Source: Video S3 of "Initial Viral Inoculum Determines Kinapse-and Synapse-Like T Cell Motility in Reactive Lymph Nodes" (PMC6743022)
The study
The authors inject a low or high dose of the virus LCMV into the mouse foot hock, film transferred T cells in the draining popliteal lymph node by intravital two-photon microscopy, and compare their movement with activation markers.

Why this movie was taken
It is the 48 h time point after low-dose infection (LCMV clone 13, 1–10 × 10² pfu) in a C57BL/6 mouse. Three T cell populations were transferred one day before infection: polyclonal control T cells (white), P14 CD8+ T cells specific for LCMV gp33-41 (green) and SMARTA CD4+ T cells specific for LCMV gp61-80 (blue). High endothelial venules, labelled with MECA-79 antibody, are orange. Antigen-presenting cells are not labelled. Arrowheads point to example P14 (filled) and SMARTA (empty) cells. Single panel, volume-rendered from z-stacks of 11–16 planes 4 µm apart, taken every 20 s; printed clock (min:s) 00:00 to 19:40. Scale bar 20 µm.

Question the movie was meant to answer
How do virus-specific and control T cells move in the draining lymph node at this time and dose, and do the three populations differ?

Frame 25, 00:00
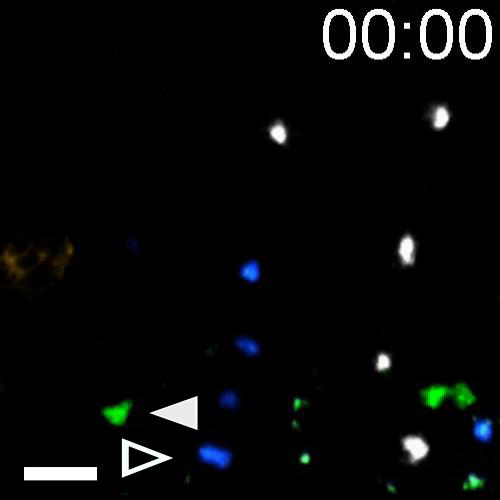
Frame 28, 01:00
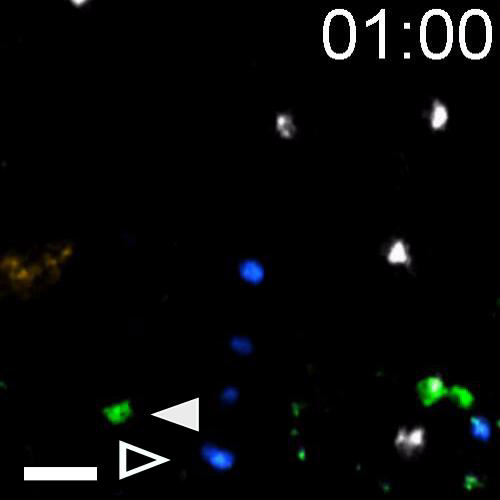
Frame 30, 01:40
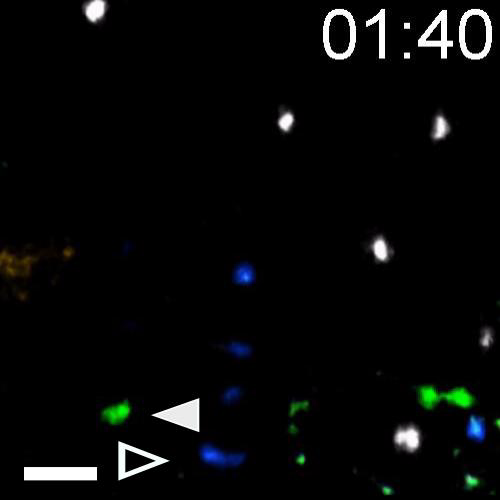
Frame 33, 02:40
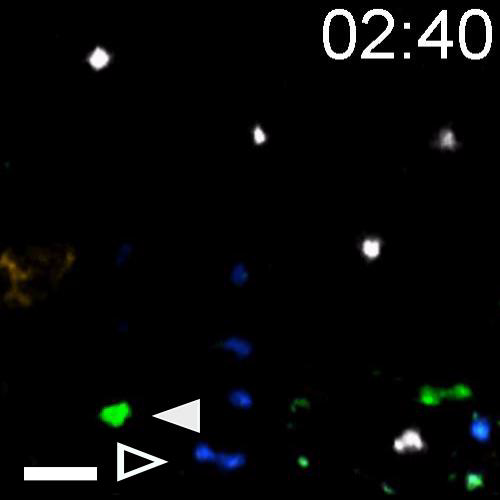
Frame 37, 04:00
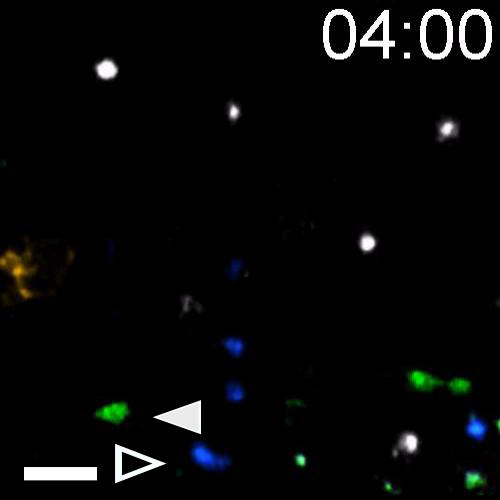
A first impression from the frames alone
Controls among the virus-specific cells are also confined, so location may explain part of the slowness. Seen: the control near the venule enters at about 04:00, then stays within a box of roughly 9 x 9 µm from about 06:00 to 15:40 before jumping about 10 µm by 16:20. The control below the P14 pair stays within about 5 µm until about 11:40. Most long control runs are in the part of the field without P14 or SMARTA cells. One fast control crosses the shared area before 02:20, so slowing there is not absolute. Inference: a local stop cue, dense tissue, weak chemokine or a damaged zone could slow cells whatever their specificity. Antigen-driven arrest would then be overestimated by pooling controls from the whole field. Rare LCMV-specific clones among the polyclonal cells are a less likely explanation.

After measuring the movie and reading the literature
Slow control T cells, but location effect unproven
Two control T cells stay in small patches beside virus-specific cells, as do 3 of 4 controls there against 2 of 6 farther away, a difference too small (p about 0.26) to show that place rather than chance or node-wide inflammation slows them.

The decisive tests, 3D distance over many fields and antigen blockade, cannot be run on this movie, and the count that can be made is inconclusive.

What is seen. Two polyclonal controls in this low-dose, 48 h node stay in small patches. The one between venule and marked P14 cell keeps to about 9 x 10 µm from 06:00 to 15:40, then shifts about 11 µm. The one below the P14 pair keeps to about 6 x 6 µm until 11:40. Drift does not explain this. The first keeps crawling at about 5 µm/min, travelling some seven times further in three minutes than the marked P14; it wanders in a small area rather than stopping. The second moves like a SMARTA cell, but is irregular and fades, so ill health or depth change is possible.

Does location matter? Of controls within 30 µm of virus-specific cells, 3 of 4 are confined; beyond that, 2 of 6 (p 0.26, from a check after merging likely continuations and adding one fast pass). Displacement trends also lean this way (p 0.057 to 0.38). Against it, one control 68 µm away is as confined as any near cell, one control crosses the P14 pair at about 24 µm/min, and speed shows no relation to distance (rho -0.05).

Other movies. One of five shows a gradient in the predicted direction (low dose, 72 h), in a field full of immobile cyan-white objects. Low dose, 24 h is marginal. High dose, 24 h shows none on five near steps, and high dose, 48 h goes the other way on three.

Explanation. The simplest reading is node-wide, antigen-independent slowing with a broad spread. The paper reports it: controls slow to 9.7 µm/min at this time and dose, with slow individual control tracks in Fig 3G and a small synapse-like fraction in Fig 3J. It discusses inflammation, thromboxane and chemokine loss, and raises location for 72 h high dose. Fig 1 also shows some CD69 on controls at 48 h low dose, consistent with bystander activation; that link is my inference. The mutant-virus co-infection separates antigen from inflammation at 24 h.

What is new. Slowing of T cells not specific for the pathogen is in this paper and in earlier toxoplasmosis work. Only a distance effect within one field would be new; the authors state that they did not specifically examine positioning of antigen-specific cells, and ten cells in one projected field do not establish it.

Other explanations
1. Local, specificity-independent slow zone, about 25%. For: 3 of 4 near against 2 of 6 far cells confined; the displacement trends above; LD 72 h gradient. Against: W8 equally confined 68 µm away; a near control passes at about 24 µm/min; W10 crawls rather than stops; none in HD 24 h, opposite in HD 48 h. No trend reached p 0.05 once fragments and static objects were handled.

2. Depth movement or track selection as the main cause, about 10%. For: the stack is 11-16 planes of 4 µm, so projected neighbours may be far apart; white and green totals fall to 0.46 and 0.58; fast cells leave and give short tracks. Against: W4 stays bright and confined for its first 5 min.

3. W4 alone is dying, damaged or autofluorescent, about 15% for that cell. For: lobed, fading; authors note nonmotile white macrophages in Videos S1 and S7. Against: W5 and W8 fade too; W4 lacks the cyan of the debris.

4. LCMV-specific or cross-reactive controls, under 5%. The authors raise this for 72 h high dose. Control CD25 stays low at low dose. By eye from Fig 1C, control CD69 is raised at 48 h low dose (roughly 20-40% positive), which fits bystander activation better and could itself slow cells node-wide (inference).

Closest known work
PMC6743022 (source, opened): same movie, same control slowing, and a location argument at another time and dose; no within-field distance analysis.

PMC2700268 (opened by passages; Toxoplasma): infection slowed T cells not specific for the parasite in a TCR-independent way, correlating with node remodelling and lower CCL21. Differs in pathogen, explanted mesenteric nodes and days 3 onward; no distance-to-specific-cell analysis in the passages read. What would be left as new is only a within-field distance effect, which this movie does not establish.

PMC4865483 and PMC6070610: search results only, not opened.

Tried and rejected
Drift as cause: common-mode step median 0.35 µm, net about 0; correction changed little. Venule registration disagreed with the debris path and was not used. Automatic correlations of 0.64 (p 0.014) in this movie and 0.64 (p 2e-5) in LD 72 h favour the local idea but are not trusted: the first includes debris, arrowhead and scale bar; the second, static objects detected in two colours and so at near-zero distance. White detections in Videos 5 and 6 include dim noise; only bright objects kept. The 40-80 µm bins were 6.9 µm/min in HD 24 h, slower than near, and 10.1 in LD 24 h. Title and repeated frames removed. My first verdict, 'not supported', was softened after the count in a check. Videos 7 and 8 not opened (limit of five).

